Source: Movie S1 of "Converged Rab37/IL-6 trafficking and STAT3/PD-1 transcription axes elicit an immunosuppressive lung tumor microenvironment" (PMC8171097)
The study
The authors ask what the small GTPase Rab37, a regulator of vesicle transport, does in immune cells around lung tumours, and whether it has a role in the secretion of the cytokine IL-6 by macrophages. They use knockout mice, cultured macrophages and patient samples.

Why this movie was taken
It is the empty-vector control in a set of live confocal movies; the others use wild-type, constitutively active (Q89L) or inactive (T43N) Rab37. RAW264.7 mouse macrophages express the GFP-tagged empty vector (green, no Rab37 fused) and RFP-tagged IL-6 (red); overlapping signals look yellow or orange. Single panel, 488 and 561 nm lasers, stated as one image every 1 s for 1 min; the printed clock runs from 0 to 62.4 s. Scale bar 10 µm. The identification rests on the file's caption; because the green signal looks punctate, one of the Rab37 constructs cannot be fully excluded.

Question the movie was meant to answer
How are the green and red signals distributed, do they overlap, and how do they move over about one minute?

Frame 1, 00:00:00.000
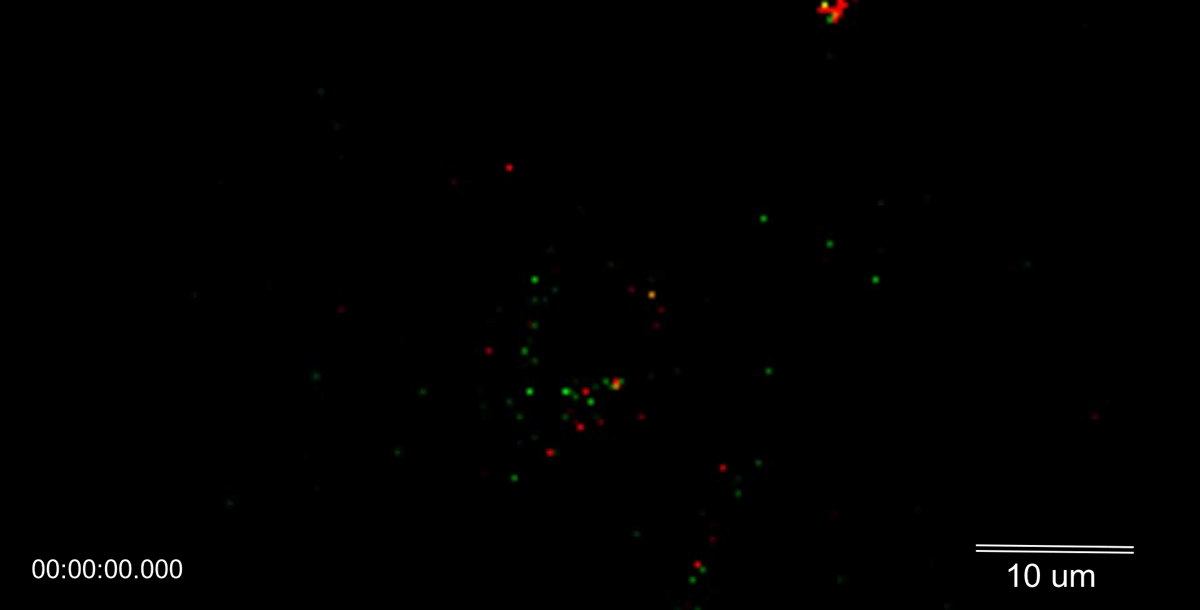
RAW264.7 macrophages make IL-6 as a secreted protein: it enters the ER, passes through the Golgi and, in other macrophage work, travels through tubulovesicular carriers and recycling endosomes to the plasma membrane. Rab GTPases in their GTP-bound state help such carriers move, tether and fuse. This control asks how RFP-IL-6 compartments behave with GFP that has no Rab37 attached, giving a baseline for chance overlap and for movement without added Rab37.

At the start, IL-6 sits in sparse, separate puncta, as expected for cargo packed into small membrane compartments, though their identity is unmarked. Puncta of both labels border a signal-free area about 7 µm wide, probably the nucleus, and are densest on one side of it, perhaps near the Golgi and microtubule-organizing centre. Most GFP and IL-6 puncta are separate; the two coincide clearly at only a couple of spots by this area and in part of a bright distant clump, which could be an aggregate, a lysosome or debris.

Free GFP should fill cytosol and nucleus evenly, so its punctate pattern is unexpected. Aggregation, lysosomal capture, autofluorescence, strict thresholding or a mislabelled Rab37 construct could explain it. A single frame cannot show transport or secretion.

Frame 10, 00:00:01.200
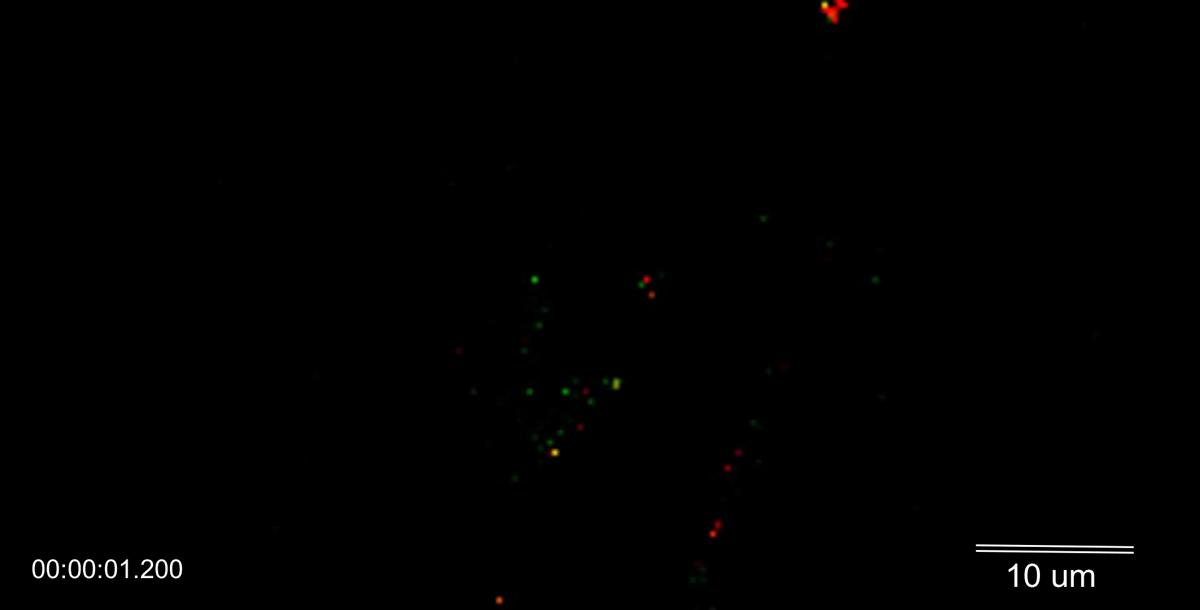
The macrophage loses about a third of its visible IL-6 signal and over 40% of its GFP in one 1.2 s step, over many puncta at once. No trafficking step would dim both labels across the field so fast, so a change in focus, bleaching or the way the first image was formed is likelier than secretion. Several GFP puncta beside the presumed nucleus, and three farther out, fade without shifting. Free GFP would diffuse micrometres in that time, so this GFP is probably bound or trapped, or the signal is autofluorescence or a trace carried over from the first image.

IL-6 changes more. An isolated punctum almost disappears, and others join the few already in a loose line beyond the perinuclear cluster, possibly along a microtubule or cell edge. In HeLa cells, secretory vesicles run along microtubules at about 1–2 µm/s [PMC7710357], but vesicles crossing the focal plane would look the same, so I cannot link these into tracks or call a loss secretion.

Overlap shifts too. On the cluster's margin facing away from the nucleus, an IL-6 spot gains strong GFP. Across the presumed nucleus the mixed spot stays in place, dimmer and richer in IL-6, as another IL-6 punctum appears beside GFP about 1 µm away. Two time points cannot separate shared carriers from brief proximity.

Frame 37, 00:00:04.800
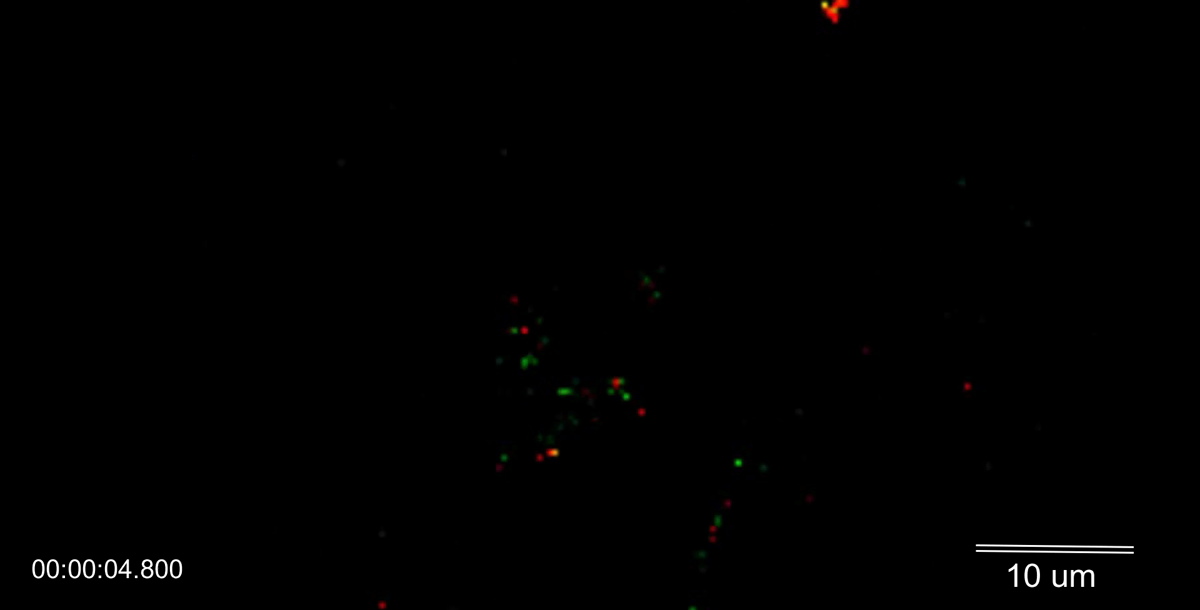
The macrophage keeps its IL-6 and GFP puncta in the same few neighbourhoods for 3.6 s, while the puncta within each one come and go. Beside the presumed nucleus, IL-6 brightens next to GFP on one flank. On the cluster's side toward the outer line, an IL-6 punctum appears by 3.6 s and looks identical at 4.8 s. Across the nucleus, the IL-6 pair fades to near background. I see no continuous outward run.

Standing still for one step is weak evidence of tethering here. Two isolated IL-6 puncta, far from the others, each last exactly two successive images, and the one I can follow through both keeps the same brightness. Successive images therefore probably share signal, so one brief detection would look like a compartment resting for 1.2 s.

In the outer line, IL-6 largely disappears and then returns near its earlier positions, with GFP intermixed. Carriers may reuse a track or anchoring site there, but puncta this small and dim could also flicker around the detection limit.

One overlap outlasts that limit: the margin spot facing away from the nucleus holds both labels in all four images, although their ratio shifts. This could be a shared compartment or close neighbours below the resolution limit, and it does not demonstrate a role for Rab37.

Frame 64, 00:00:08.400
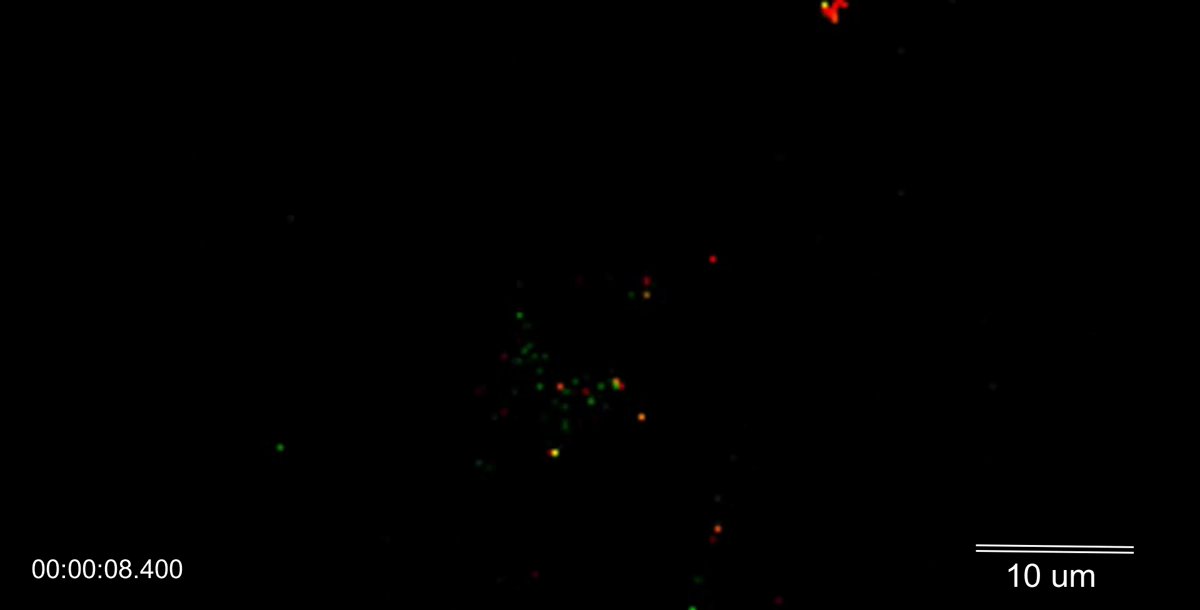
The macrophage now has more spots where IL-6 and GFP coincide: about 1 in 16 IL-6 puncta at 4.8 s and 6 in 14 at 8.4 s. These form largely in place. The IL-6 punctum on the cluster's side toward the outer line stays within about half a micrometre through every image since 3.6 s, too long for shared signal between successive images to explain, and abruptly gains GFP in the last step. The persistent double-labelled margin spot shifts toward GFP, and mixed spots appear across the presumed nucleus and in the outer line. A GFP-bearing compartment may have docked beside IL-6, or both labels may collect in endolysosomes. Autofluorescence could contribute, although the changing ratios argue against constant bleed-through. If this is empty vector, such overlap needs no added Rab37.

Isolated puncta of both labels vanish together between 6.0 and 7.2 s, and a distant GFP punctum appears in that step. The lost IL-6 and GFP puncta had each been present for just two images with little change in brightness, so they were probably detected once, together, and dropped out together. This is not good evidence for refocusing, transport or secretion. IL-6 also returns across the nucleus, so its earlier fading was not lasting loss.

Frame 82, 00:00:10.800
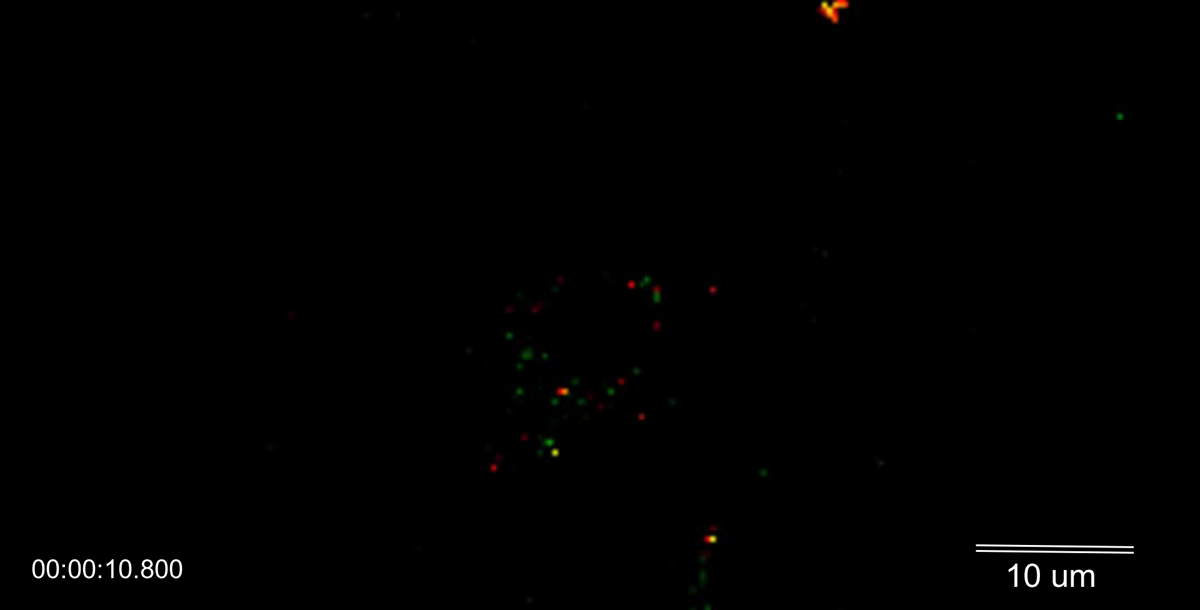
The macrophage's IL-6 compartments gain and lose GFP while staying put, so overlap here looks reversible rather than like maturation of a shared carrier. The side spot toward the outer line, which had just acquired GFP, shifts further toward GFP by 9.6 s, then abruptly loses it as its IL-6 also halves. I now doubt my suggestion of docking there; transient neighbours, focus shifts or noisy detection fit as well. Conversely, IL-6 within the perinuclear cluster gains an adjoining GFP signal that lasts to the end, the double-labelled margin spot persists, and a pair in the outer line becomes more mixed.

Across the signal-free area, IL-6 and GFP now form a mostly separate arc, and faint IL-6 appears on another side. This strengthens the nucleus interpretation.

An isolated IL-6 punctum beyond this arc is present at 8.4 and 9.6 s, then a similar one appears about 1.9 µm away at 10.8 s. If successive images share signal, each is one detection and the two are about 2.4 s apart. The same vesicle would then have averaged about 0.8 µm/s, well within motor range, but a single jump could equally be replacement by another vesicle.

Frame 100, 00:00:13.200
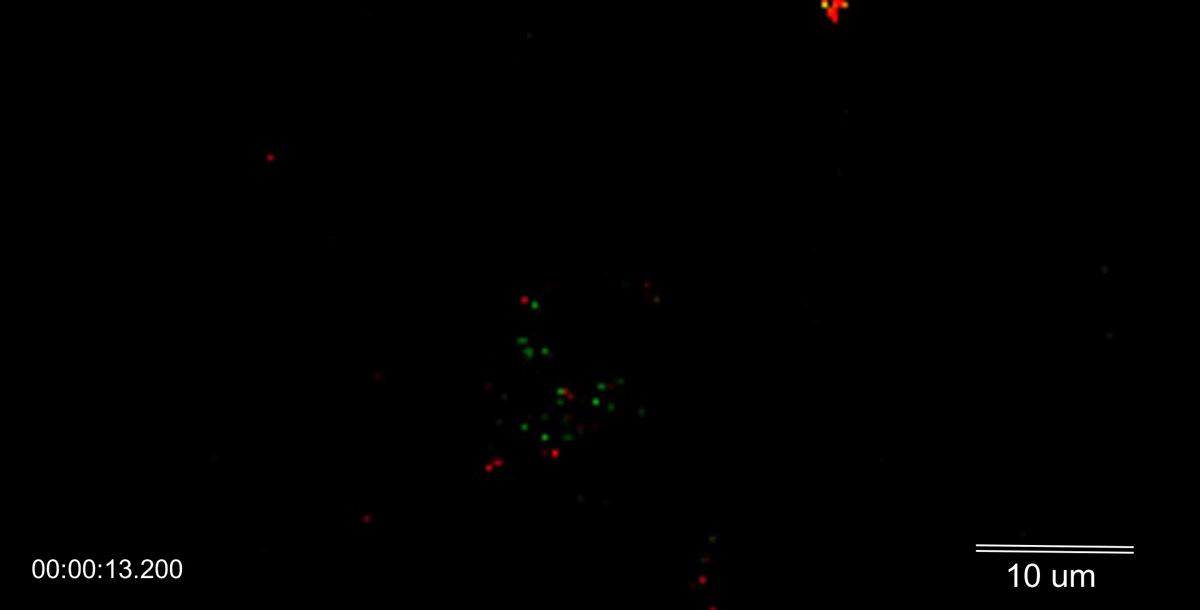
The macrophage's most durable site of IL-6/GFP overlap comes apart abruptly. The margin spot facing away from the nucleus carried both labels from 1.2 to 12.0 s, then loses its GFP by 13.2 s while IL-6 remains in place. About 11 s of shared position suits one compartment or closely held neighbours; loss of one label alone favours neighbours, or GFP quenching or detachment.

Other overlaps end too. The side spot toward the outer line is already gone at 12.0 s, and the mixed spot in the outer line nearly vanishes at 13.2 s. Within the cluster, IL-6 and GFP resolve into adjacent puncta about 0.5 µm apart, so close neighbours now explain that overlap better than one shared carrier.

About half of the GFP puncta are lost in the last step and total GFP falls by about a quarter, whereas total IL-6 does not fall. A simple focus change should dim both, so this was mainly a change in the GFP signal. Distant GFP puncta and the isolated IL-6 punctum disappear then as well, but each lasted only two images, probably one detection; this also weakens my motor-run reading.

Some perinuclear GFP stays put, and IL-6 brightens at the cluster's far margin, now for at least three images, which probably reflects tethered compartments.

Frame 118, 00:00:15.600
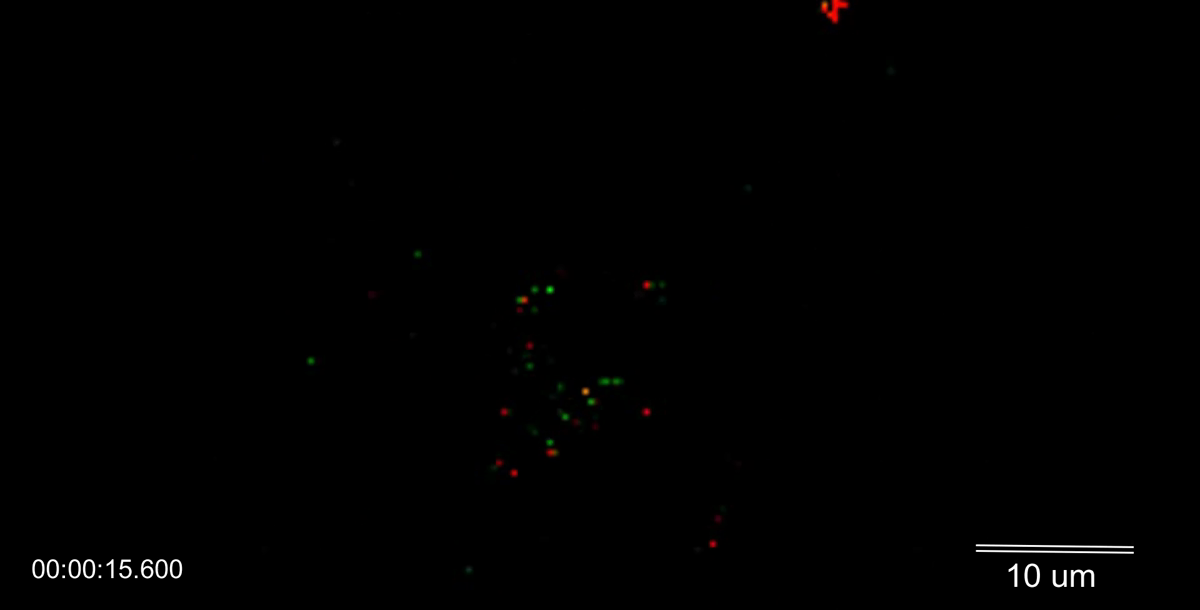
The macrophage's IL-6 compartments regain GFP neighbours almost as quickly as they lost them, so the coming-apart I described at 13.2 s was not lasting. At the margin spot facing away from the nucleus, IL-6 becomes double-labelled in place by 14.4 s, then shows the two labels side by side, most simply explained by close compartments shifting within the resolution limit. Inside the cluster the adjacent pair fades and a mixed spot appears roughly 1 µm away. It could be that pair moved, or a new meeting.

Other IL-6 puncta keep or regain their places. One on the upper flank holds still through all three images while GFP comes to overlap it. On the side toward the outer line, IL-6 reappears by 14.4 s at the site vacated at 12.0 s and brightens, as an anchored compartment would if it passed through focus. In the outer line, IL-6 reappears about 2.3 µm nearer the cluster by 14.4 s and is unchanged at 15.6 s. A motor-driven hop is possible, but so is replacement.

Distant IL-6 puncta vanish together at 15.6 s after exactly two images, so this marks two brief detections rather than a third refocusing or secretion. The distant clump loses about half its GFP while its IL-6 hardly changes.

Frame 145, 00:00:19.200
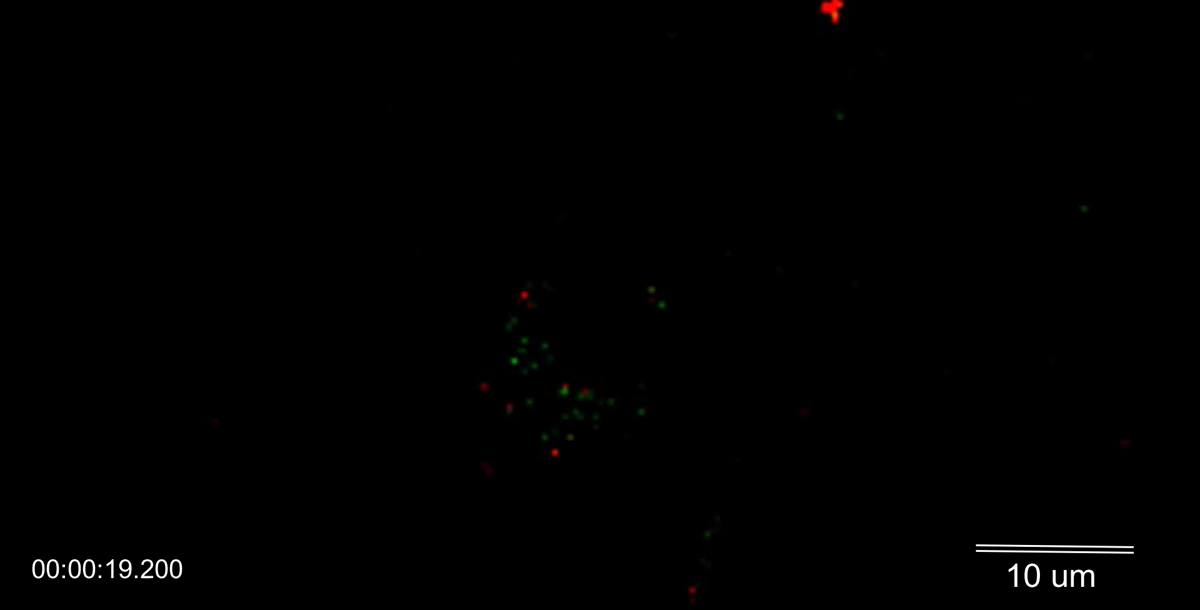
The macrophage keeps its perinuclear GFP and IL-6 population in place while its visible members are largely replaced. Most puncta persist at 16.8 s. By 18.0 s the bright upper GFP punctum and the last distant GFP punctum are gone, each after exactly two images, so their joint loss may be no more than two brief detections ending together. The IL-6 spot on the side toward the outer line is lost in the same step after three images, and weak GFP takes its position. Many dimmer GFP puncta fill the cluster at 18.0 and 19.2 s, although total GFP falls slightly. A different optical section through a dense compartment, perhaps Golgi or endosomes, could do this. GFP release or vesicle fission is possible, but I see no puncta dividing.

At the margin spot facing away from the nucleus, IL-6 becomes GFP-dominated, then evenly mixed, then IL-6 alone, at nearly one site; the central mixed spot also separates into dim neighbours. This further supports reversible proximity over lasting co-packaging.

In the outer line, IL-6 appears about 3 µm farther out at 18.0 s and is unchanged at 19.2 s, near where GFP showed at 16.8 s. With no intermediate positions, replacement explains this as well as transport.

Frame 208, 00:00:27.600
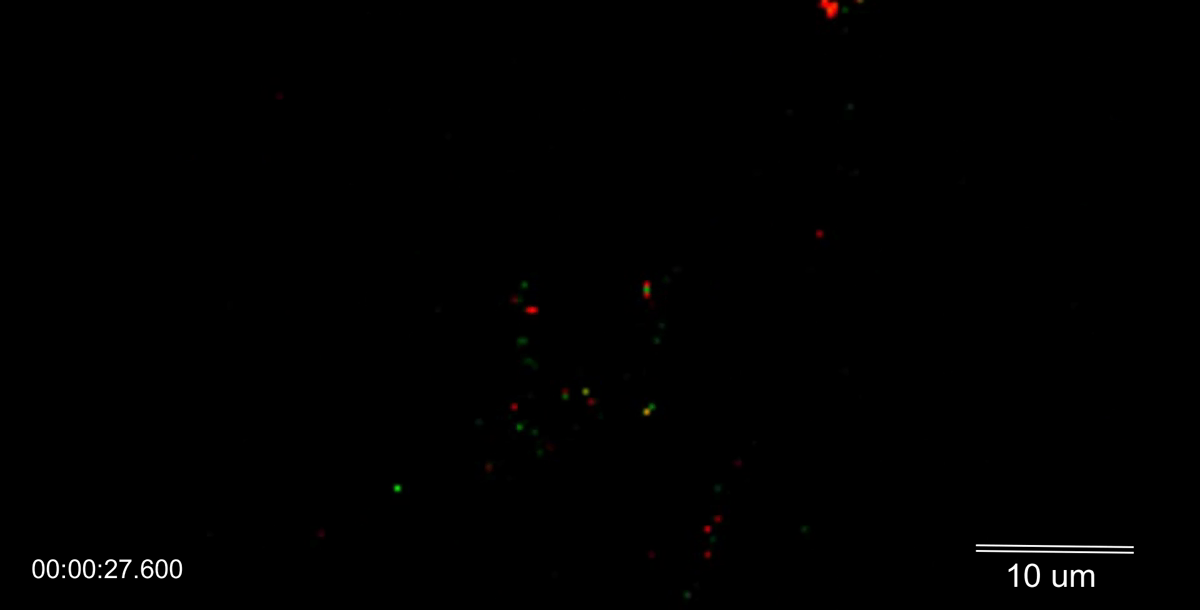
The macrophage forms a long-lasting overlap on the cluster's side toward the outer line, again built in place. IL-6 appears there by 20.4 s, where GFP had been, and barely moves. It gains GFP at 22.8 s and is still double-labelled at 27.6 s, with GFP also beside it. Nearly 5 s of shared position is too long for signal shared between successive images, and suits a tethered or joint compartment, perhaps endolysosomal. Together with the 11 s overlap that ended after 12.0 s, it means I overstated the case against co-packaging. Two unresolved neighbours remain possible, and in true empty vector this would be Rab37-independent background.

The margin spot facing away from the nucleus passes from IL-6 through GFP to a mix, fades at 26.4 s and is almost gone at 27.6 s. Signal had marked that place since the start, about 26 s, which makes it a probable anchoring site; focus loss explains its end as well as fusion. Across the presumed nucleus, GFP gives way to IL-6, ending with GFP between two IL-6 signals.

The cluster's many dim GFP puncta thin out, consistent with another change of optical section. IL-6 returns to the outer line by 22.8 s and mostly lingers, favouring repeated occupancy over steady outward transport.

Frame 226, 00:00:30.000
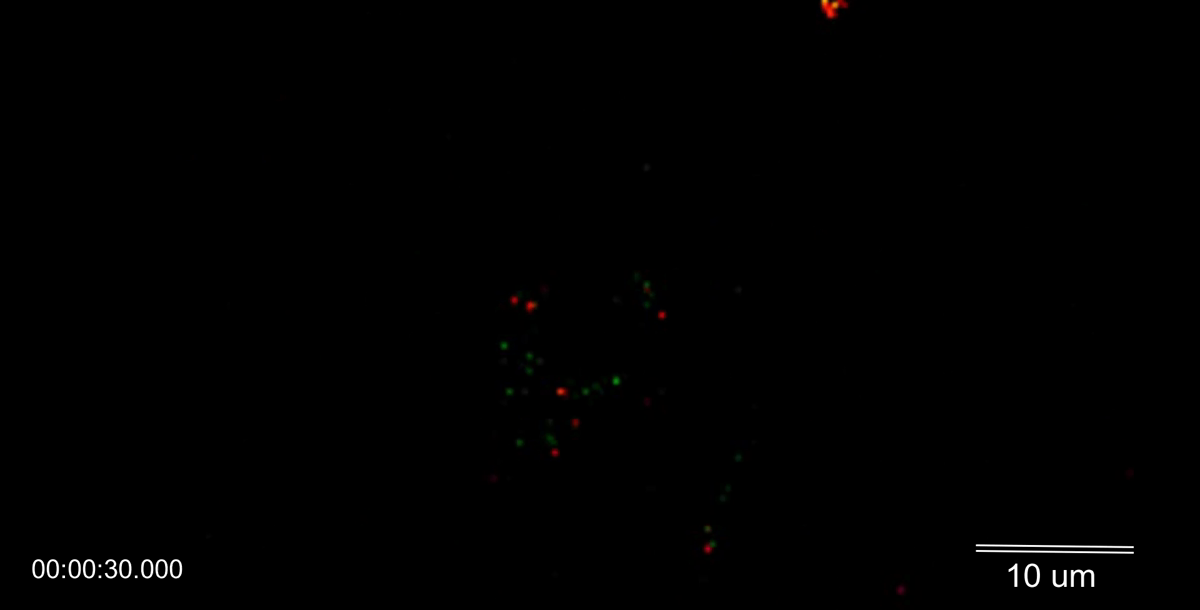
The macrophage's second-longest IL-6/GFP overlap so far, on the cluster's side toward the outer line, ends here. Both labels, and the GFP beside them, disappear together by 28.8 s. Joint loss would fit one shared compartment leaving the section or fusing. About half the IL-6 puncta go in the same step and both labels' totals fall by a fifth to a quarter, so focus or detection may contribute, although the distant clump does not dim. The distant GFP and IL-6 puncta lost then had lasted only two images and say little. A second mixed spot, nearer the cluster's centre, loses IL-6 while its GFP stays in place to 30.0 s, favouring separable neighbours there.

A short row of GFP puncta bordering the presumed nucleus holds position from 28.8 to 30.0 s as its far member brightens; one step cannot show tethering. IL-6 reappears at the margin spot facing away from the nucleus and strengthens, so that place is reused. By 30.0 s a bright IL-6 spot with some GFP forms centrally, and one outer-line IL-6 site becomes dim and mixed.

Across the nucleus, IL-6 fades from the GFP site and appears about 2 µm away. That could be a motor-driven hop or replacement; no intermediate position links them.

